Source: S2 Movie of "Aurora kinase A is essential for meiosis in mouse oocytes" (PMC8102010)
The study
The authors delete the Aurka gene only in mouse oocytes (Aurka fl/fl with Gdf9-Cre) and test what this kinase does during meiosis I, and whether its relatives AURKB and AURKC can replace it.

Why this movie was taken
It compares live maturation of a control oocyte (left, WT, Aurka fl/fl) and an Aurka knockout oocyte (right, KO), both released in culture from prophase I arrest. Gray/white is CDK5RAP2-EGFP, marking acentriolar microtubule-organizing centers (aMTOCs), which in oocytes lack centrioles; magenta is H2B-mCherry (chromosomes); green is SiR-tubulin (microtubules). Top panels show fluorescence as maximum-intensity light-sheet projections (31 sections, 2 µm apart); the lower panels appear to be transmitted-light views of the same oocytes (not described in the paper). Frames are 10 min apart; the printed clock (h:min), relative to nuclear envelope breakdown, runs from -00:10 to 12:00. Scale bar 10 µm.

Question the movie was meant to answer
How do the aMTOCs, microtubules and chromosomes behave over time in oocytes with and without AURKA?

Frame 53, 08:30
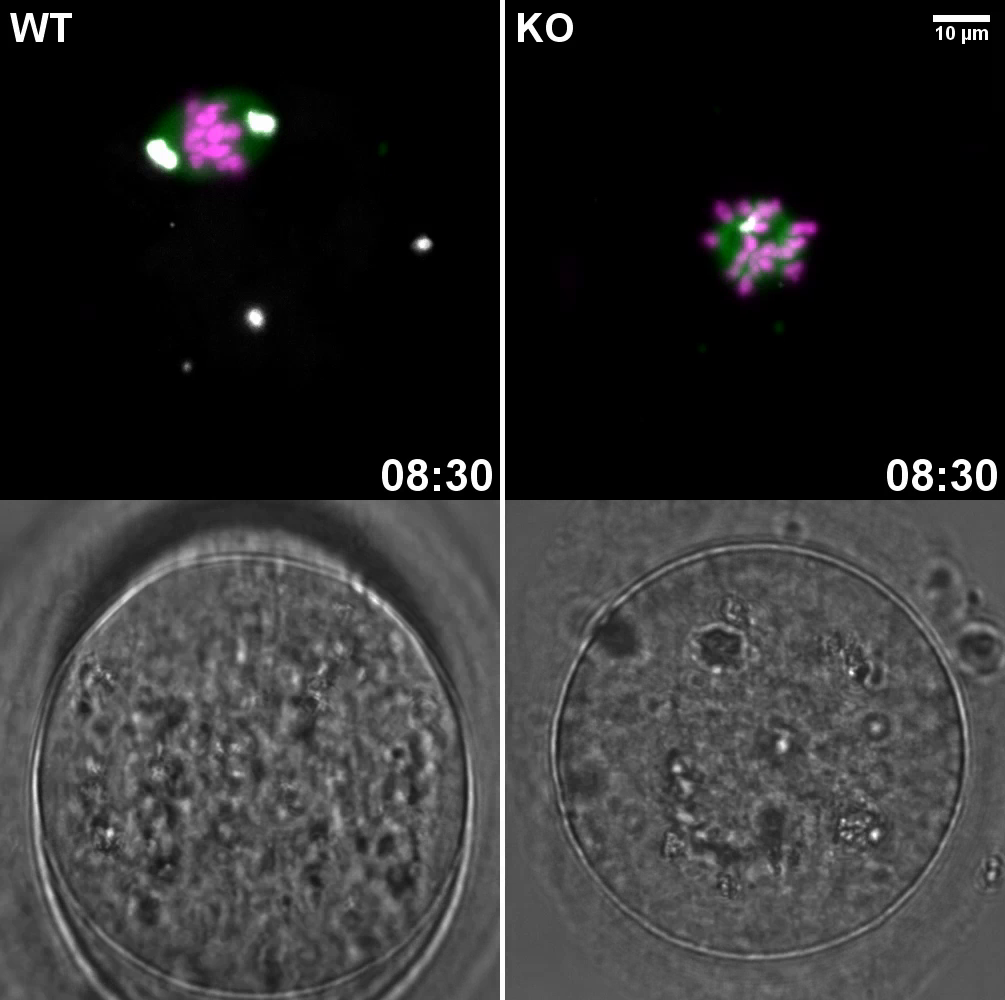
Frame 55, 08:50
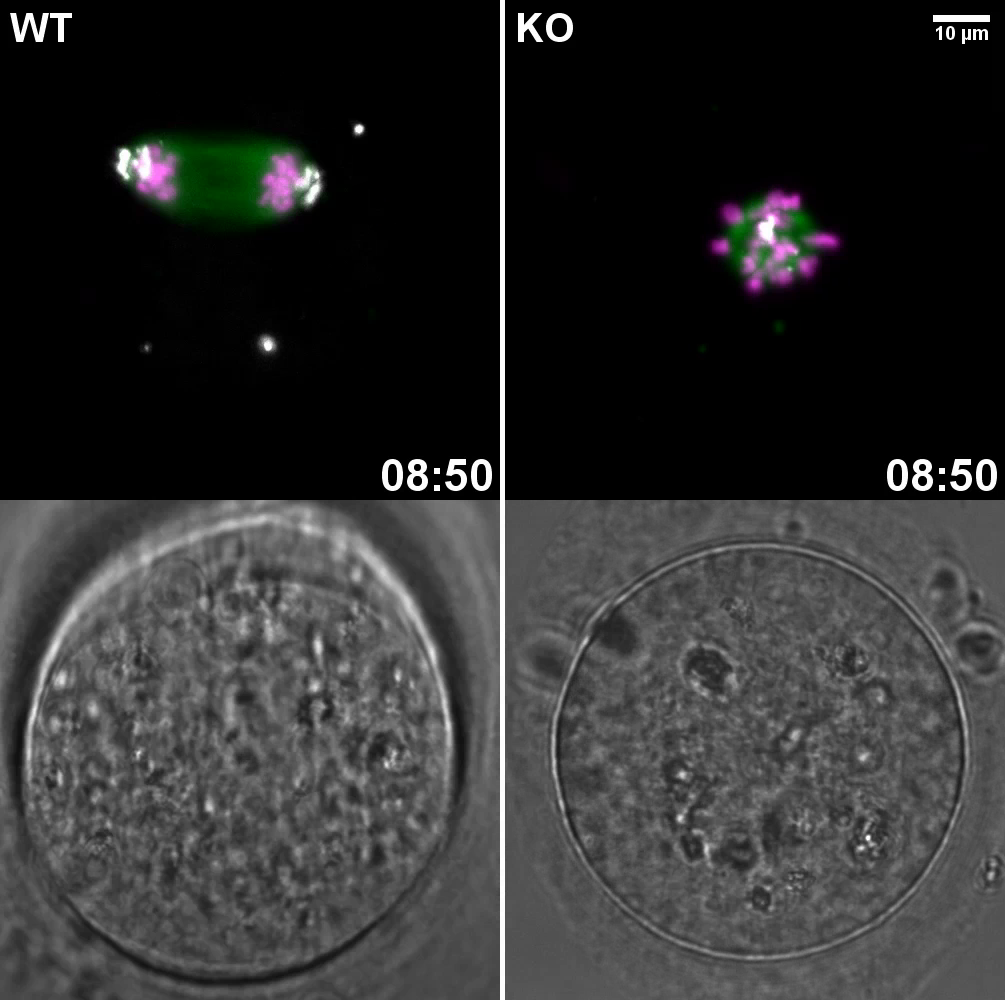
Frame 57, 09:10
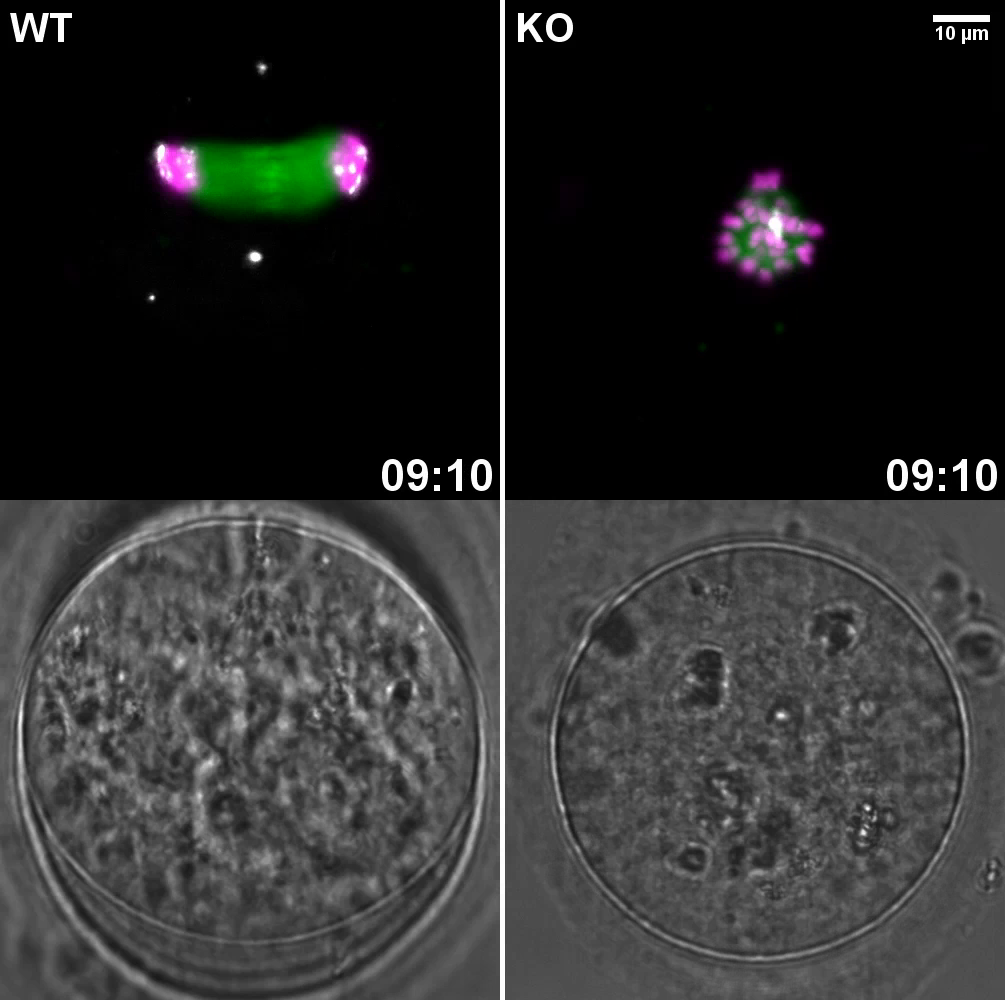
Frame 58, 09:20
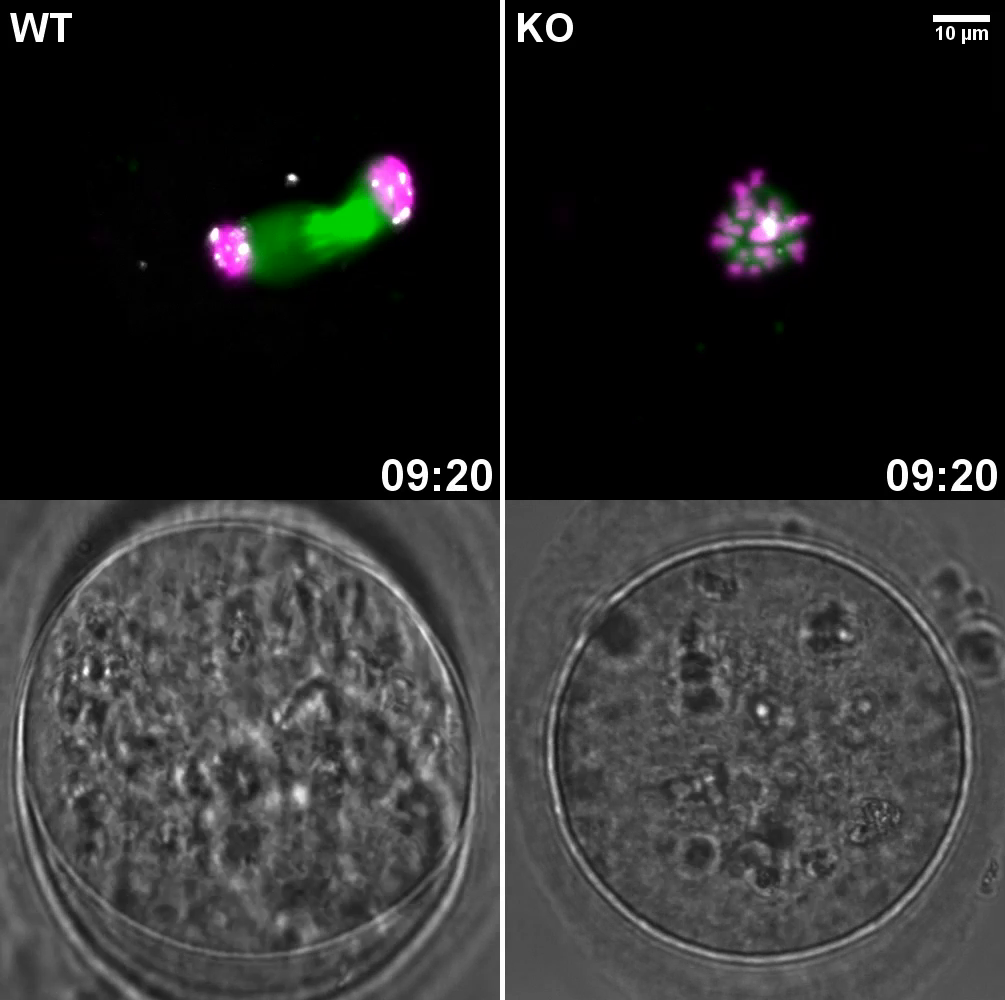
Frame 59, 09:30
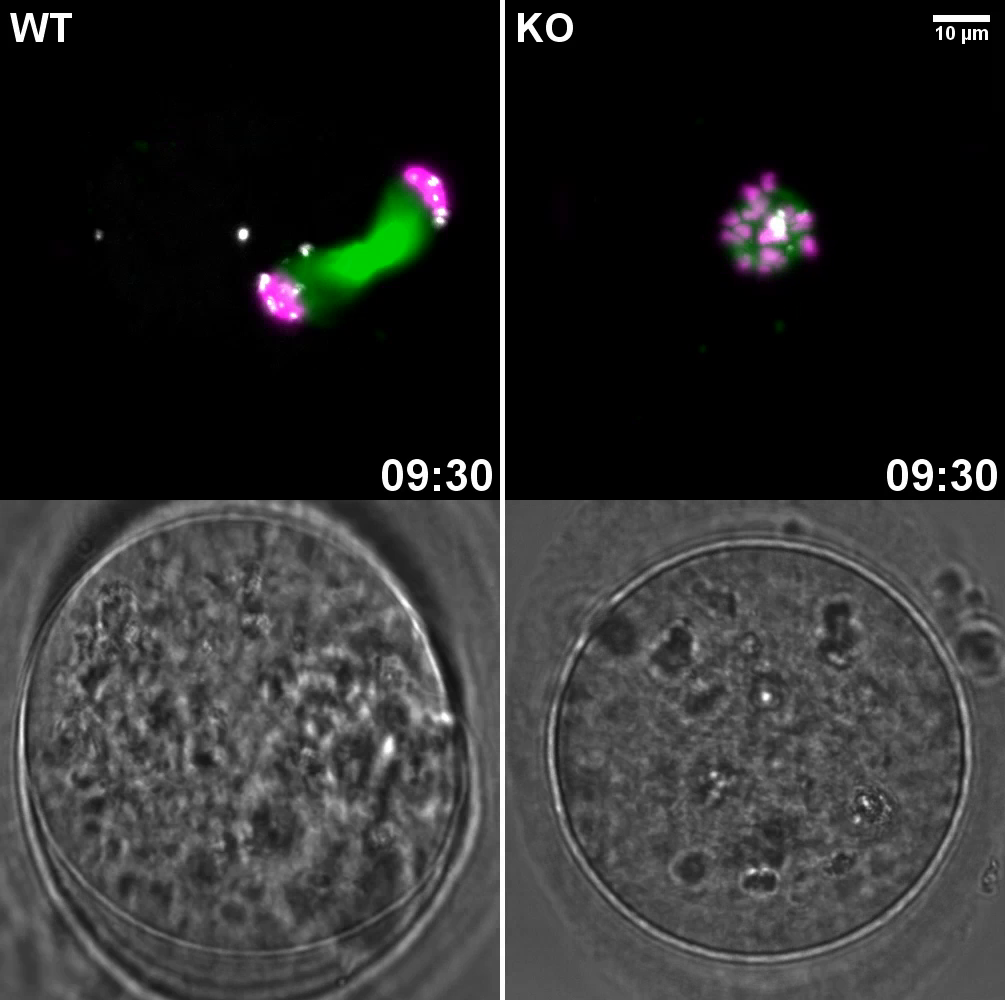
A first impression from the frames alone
Cytoplasmic aMTOCs shrink but stay whole when pole aMTOCs fragment at anaphase I, then regrow toward metaphase II. Seen: between 08:30 and 08:50 both compact pole bodies break into many small foci. The bright cytoplasmic aMTOC in the same cell stays one round body. Free cytoplasmic foci then look smaller and dimmer from about 09:10 to 10:20, and both remaining ones become clearly larger and brighter from 11:00 to 12:00, with no visible fusion of the two. Established: CDK1/PLK1 activity falls at anaphase I and rises again for meiosis II, and it controls pericentriolar recruitment in other systems. Inference: two processes may be separable. A cell-wide, cell-cycle-linked change may set how much CDK5RAP2 each aMTOC holds, while break-up needs local spindle forces or spindle-bound kinases. This argues against falling CDK1 alone as the cause of pole fragmentation. Individual foci cannot be tracked with certainty from 09:10 to 09:30, and depth affects brightness.

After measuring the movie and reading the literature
Free oocyte MTOCs shrink at anaphase, then regrow
In one mouse egg cell, two of three free-floating microtubule centres lost about half of their labelled scaffold at the first division without visibly splitting, while those at the spindle poles broke into many pieces, and the two centres that stayed free then grew larger than before.

A mouse oocyte carries microtubule-organizing centres without centrioles. Most join the spindle poles, but a few stay free in the cytoplasm. The causal tests needed here (unsaturated 3D intensity in many controls, a kinase readout, and microtubule or motor inhibition at anaphase) cannot be run on these movies. What follows is a description of one oocyte, plus one partial repeat.

Between 08:40 and 08:50, as chromosomes separate, both compact pole bodies become clusters of small foci. Three of three free foci stay single. Two of three lose signal clearly: the largest falls from 60k at 08:30 to 30k at 10:00, its diameter from 16.4 to 10.0 pixels, and the second from 38k to 13k. The smallest fluctuates between 3 and 8k and shows no sustained fall. From about 10:20, while the second spindle forms, both foci that remain free grow past their earlier size, the smallest about six-fold. The second focus joins the new spindle pole instead.

Several measurements count against a simple reading. The oocyte rolls in the same interval as the first drop. White signal over poles and chromosomes does not fall at anaphase, although that measure is contaminated by overlap. The arrested knockout, meant as a scaling control, is inconclusive because two measures disagree. The largest focus touches a strand from the pole at 11:20, after it had doubled. Slow build-up of expressed CDK5RAP2-EGFP could explain much of the overshoot. Still, the largest focus stays low for over an hour through repeated movement and then rises together with another, which roll or bleaching does not easily produce.

One of one other testable oocyte, the knockout rescued with AURKA-EGFP in S1, has a free focus that dims from 5-6k to 0.2k and recovers to 3.6k. The label is a kinase that may leave on its own account, and focus identity is uncertain at the low point. It does not repeat the contrast with pole break-up.

The best reading is that free aMTOCs lose and regain scaffold with the cell cycle, and that break-up needs spindle attachment. Both causes are inferred. The first reader's argument against falling CDK1 does not hold fully: kinase loss could weaken all aMTOCs while only loaded ones break. Dissolution plus force-driven rupture is established for worm centrosomes.

The source paper stops its aMTOC analysis at 8 h and pools free and pole foci; Fig 5A shows the 08:50 frame without comment. What remains new is the side-by-side comparison in one oocyte: a modest new case of a known kind.

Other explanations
1. Depth, roll or stack clipping (about 20%). For: roll at the same interval as the first drop; the 62-um stack may not span the oocyte. Against: A stays low through repeated movement, and A and C rise together from different places. No depth control was possible.
2. Display scaling, bleaching or saturation (about 10%). The KO control is inconclusive: its top-hat sum falls (216k at 08:20, 186k at 08:40, 198k at 09:00, 157k at 09:20; 91k at 12:00), while its count of pixels above 230 rises at 08:50-09:40 (114 to 201-234) and dips at 09:50-10:00 (96-109). Signal in the S1 AURKB panel falls steadily from 30 to 11. Against: neither trend is the V seen in A, and bleaching cannot produce regrowth.
3. Fusion or captured pole material as main source of A's growth (about 15%). For: strand contact at 11:20. Against: A doubles before it; C grows without contact.
4. Slow accumulation of expressed CDK5RAP2-EGFP (about 40% as a contributor to regrowth and overshoot). For: C ends about six-fold above its start; B grew from about 28k to 38k in late MI. Against as sole cause: it cannot produce the drop in A and B.
5. Free aMTOCs split below resolution or are too small to break (about 20%). Not excluded.
6. In S1, AURKA leaving aMTOCs at anaphase for reasons of its own (about 50% for that repeat): the label is a kinase, not scaffold.

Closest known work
Nearest, opened: PMC6684319, C. elegans PCM at mitotic exit: phosphatase-driven dissolution, then rupture into packets by cortical force; no packets without force. Same two-step logic, with causal tests this movie lacks; differs in being centriolar, mitotic and worm.
PMC5829501 (opened): PP2A plus microtubule pulling; nocodazole lets deformed PCM relax to a sphere.
PMC7147112 (opened): PCM weakens at anaphase onset as PLK-1 leaves.
PMC4501430 (opened): mouse oocyte MTOC fragmentation by PLK1, dynein and KIF11 at meiosis I entry, not anaphase I; it cites anaphase centrosome fragmentation in mitosis (PMC2171684, not readable).
PMC4319955 (opened): PLK1 inhibition removes cytoplasmic MTOCs; no anaphase time course of them found.
PMC3777981, PMC5797964 (opened): no matching result found.
Left as new: the side-by-side comparison of free and pole aMTOCs through anaphase I and into meiosis II, in one mouse oocyte. Older fixed-cell work and later work on metaphase cytoplasmic MTOCs, known to me from memory only and not found in the open search, may already cover part of it.

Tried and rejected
Polar CDK5RAP2 total through anaphase: min(R,G,B) turns magenta-green overlap on chromosomes into false white; taken at face value it shows no fall, against a loss across all aMTOCs. Automatic focus counts: contaminated by chromosome texture. H2B sum as depth control: varies with saturation and tubulin overlap. KO as scaling control: two measures disagree, so it is inconclusive and supports neither side. C as a third shrinking focus: dropped, values too noisy. Wording that all free foci or all aMTOCs follow one cell-wide signal: dropped.

